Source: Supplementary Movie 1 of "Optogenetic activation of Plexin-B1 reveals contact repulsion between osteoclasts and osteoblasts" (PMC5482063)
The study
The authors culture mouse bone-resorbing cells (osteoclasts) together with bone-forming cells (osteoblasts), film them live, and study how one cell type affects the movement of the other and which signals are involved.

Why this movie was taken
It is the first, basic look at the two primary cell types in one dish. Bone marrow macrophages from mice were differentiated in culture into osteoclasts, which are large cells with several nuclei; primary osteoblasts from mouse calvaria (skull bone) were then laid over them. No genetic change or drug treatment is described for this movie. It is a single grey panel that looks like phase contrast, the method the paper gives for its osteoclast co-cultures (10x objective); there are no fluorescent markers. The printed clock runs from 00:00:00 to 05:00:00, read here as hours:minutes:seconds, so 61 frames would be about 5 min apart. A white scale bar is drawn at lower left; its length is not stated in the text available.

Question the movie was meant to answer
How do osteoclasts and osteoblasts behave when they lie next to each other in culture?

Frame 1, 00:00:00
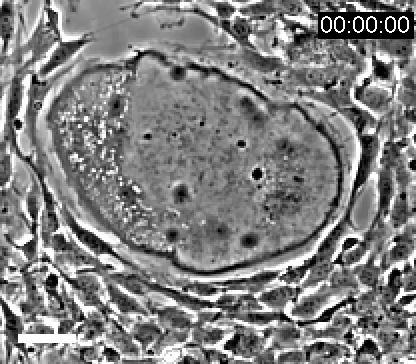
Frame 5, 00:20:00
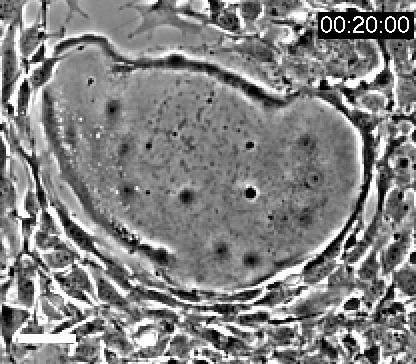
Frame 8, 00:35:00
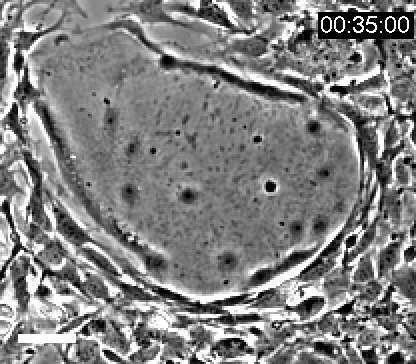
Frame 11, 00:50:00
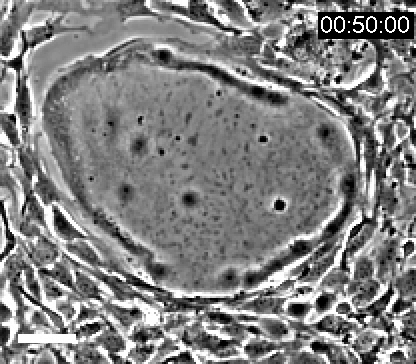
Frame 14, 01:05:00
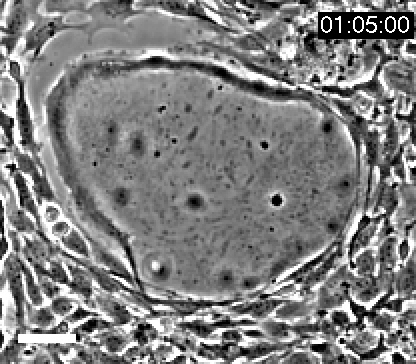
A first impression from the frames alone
Neighbours give way around the osteoclast and leave the vacated clearing largely empty. Seen: neighbours on the old lobe's side move outward by about a third of a scale bar by 01:20, while the osteoclast's visible edge there stands nearly still. Those below open a gap from about 02:25. Both groups remain out when the osteoclast retracts, so gaps up to about a scale bar wide stay mostly cell-free. Abrupt recoil of cell bodies is rare. Established knowledge: osteoclast semaphorin 4D can act on osteoblast plexin-B1. Inference: short-range or contact repulsion could maintain the clearing. An unseen lamella, altered matrix, mechanical pushing at other times or general migration remain possible.

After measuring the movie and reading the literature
Bone-forming cells stay back around an osteoclast
Around one large bone-resorbing cell, neighbouring bone-forming cells below and to the left are displaced outward as it spreads and mostly stay out when it pulls back, leaving a partly empty strip that the source paper already shows and attributes to pushing and contact repulsion.

The cause of this clearing is not tested in the movie: there is one osteoclast, no perturbation, and the paper's knockout movies are sparse wound-edge assays. What can be checked is the movement.

A large osteoclast sits inside a dense sheet of osteoblasts. At three cleanly traced radii below and to the lower left, the inner edge of the sheet moves outward by 36, 54 and 30 px in five hours, about 25-45 µm (scale). At 4 of 5 clean radii the neighbours have not come back by the end; on the right (345 degrees) they end closer. Leftward drift of about 8 px matters: removing common motion halves the early outward flow on the left.

The reader's 'nearly still' edge holds only on the left side. Below, osteoclast rim and neighbours advance together until about 100-125 min, which looks like displacement by the spreading cell. The osteoclast then pulls back while the neighbours stay out. I first read one radius as continued retreat of the neighbours, but a closer kymograph shows the trace changing objects; flow beyond the border is only +1 to +9 px between 160 and 240 min, and about zero later. So the border persists rather than keeps receding.

Nor is the strip continuously vacant. The osteoclast sweeps back into it several times, and one osteoblast held a process in it for about 50 min, until it flattened as the osteoclast front arrived. The gap matches bare dish in brightness more than osteoclast, though a very thin lamella is not excluded.

Displacement without spring-back would explain much of this. Contact repulsion would also help keep neighbours out, and the paper supports it in other assays. In the movies I opened, plexin-positive cells turn away after contact in 3 of 3 (S2, S3, S5) and Plexin-B1-null cells keep contact in 2 of 2 (S6, S7), by eye. Fig. 1f-i and Suppl. Fig. 4b quantify this, with macrophages as a further control.

The source paper reports the finding for this very movie: osteoclasts pushed osteoblasts away, as in earlier reports, leaving physical gaps with no lamellipodia toward the osteoclast. Suppl. Fig. 1a enlarges the lower-left gap. The receptor-loss test the reader asked for was done there in MC3T3-E1 cells. What is left is the timing of the border in one cell and a brief exception to 'lacked protrusions'. I score it low.

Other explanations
1. Mechanical displacement of a crowded sheet that does not spring back, with no repulsion needed (about 40% as sufficient; shares the first step with the best explanation). For: edges move together, and outward motion fades once the osteoclast stops advancing. Against: the collapse of the process at contact (1 event), though an advancing front could flatten it mechanically.
2. Drift or general migration (about 15% as the main cause). For: about 8 px leftward shift, and left-side flow halves after correction. Against: net 30-54 px at three radii and inward movement on the right.
3. Gap is thin lamella rather than bare dish (about 15% for part of it). For: a bright strip beside the old lobe, frames 1-13. Against: the lower gap (135-141) matches the bare upper-left area (135-138) and is brighter than osteoclast interior (121-123); phase halo weakens this.
4. Surface altered by the osteoclast (about 10%). Against: an osteoblast process held on there for 50 min.

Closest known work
PMC5482063 (source paper, opened): same movie, gap and pushing, with contact repulsion through Plexin-B1 tested by knockout in MC3T3-E1 cells; only the timing of the movement is not given. Its refs 4 and 30 (osteoclasts pushing osteoblasts) and 28 (reduced spacing in vivo on Sema4D or Plexin-B1 loss) were not opened. PMC5775424 (opened, passages only): in vivo, mature osteoblasts and osteoclasts mainly occupy discrete territories with limited contact; no repulsion dynamics in the passages read. PMC6018527 (abstract only): review of Sema4D in bone. Left as new: only the timing in one cell.

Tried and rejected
Withdrawn from my first draft: that neighbours keep moving outward by about 30 px at 240 deg while the osteoclast retreats; this was the trace switching objects, and flow shows only a few px. Net shifts at 240 and 250 deg dropped for the same reason. Texture threshold for clearing area: cannot separate smooth osteoclast from bare dish. First optical flow sums: leftward bias; repeated with median removal, which is itself imperfect because the far cells move. Corner registration: corners disagree. Three literature searches found only the source paper as a direct match; a podosome search gave nothing opened.

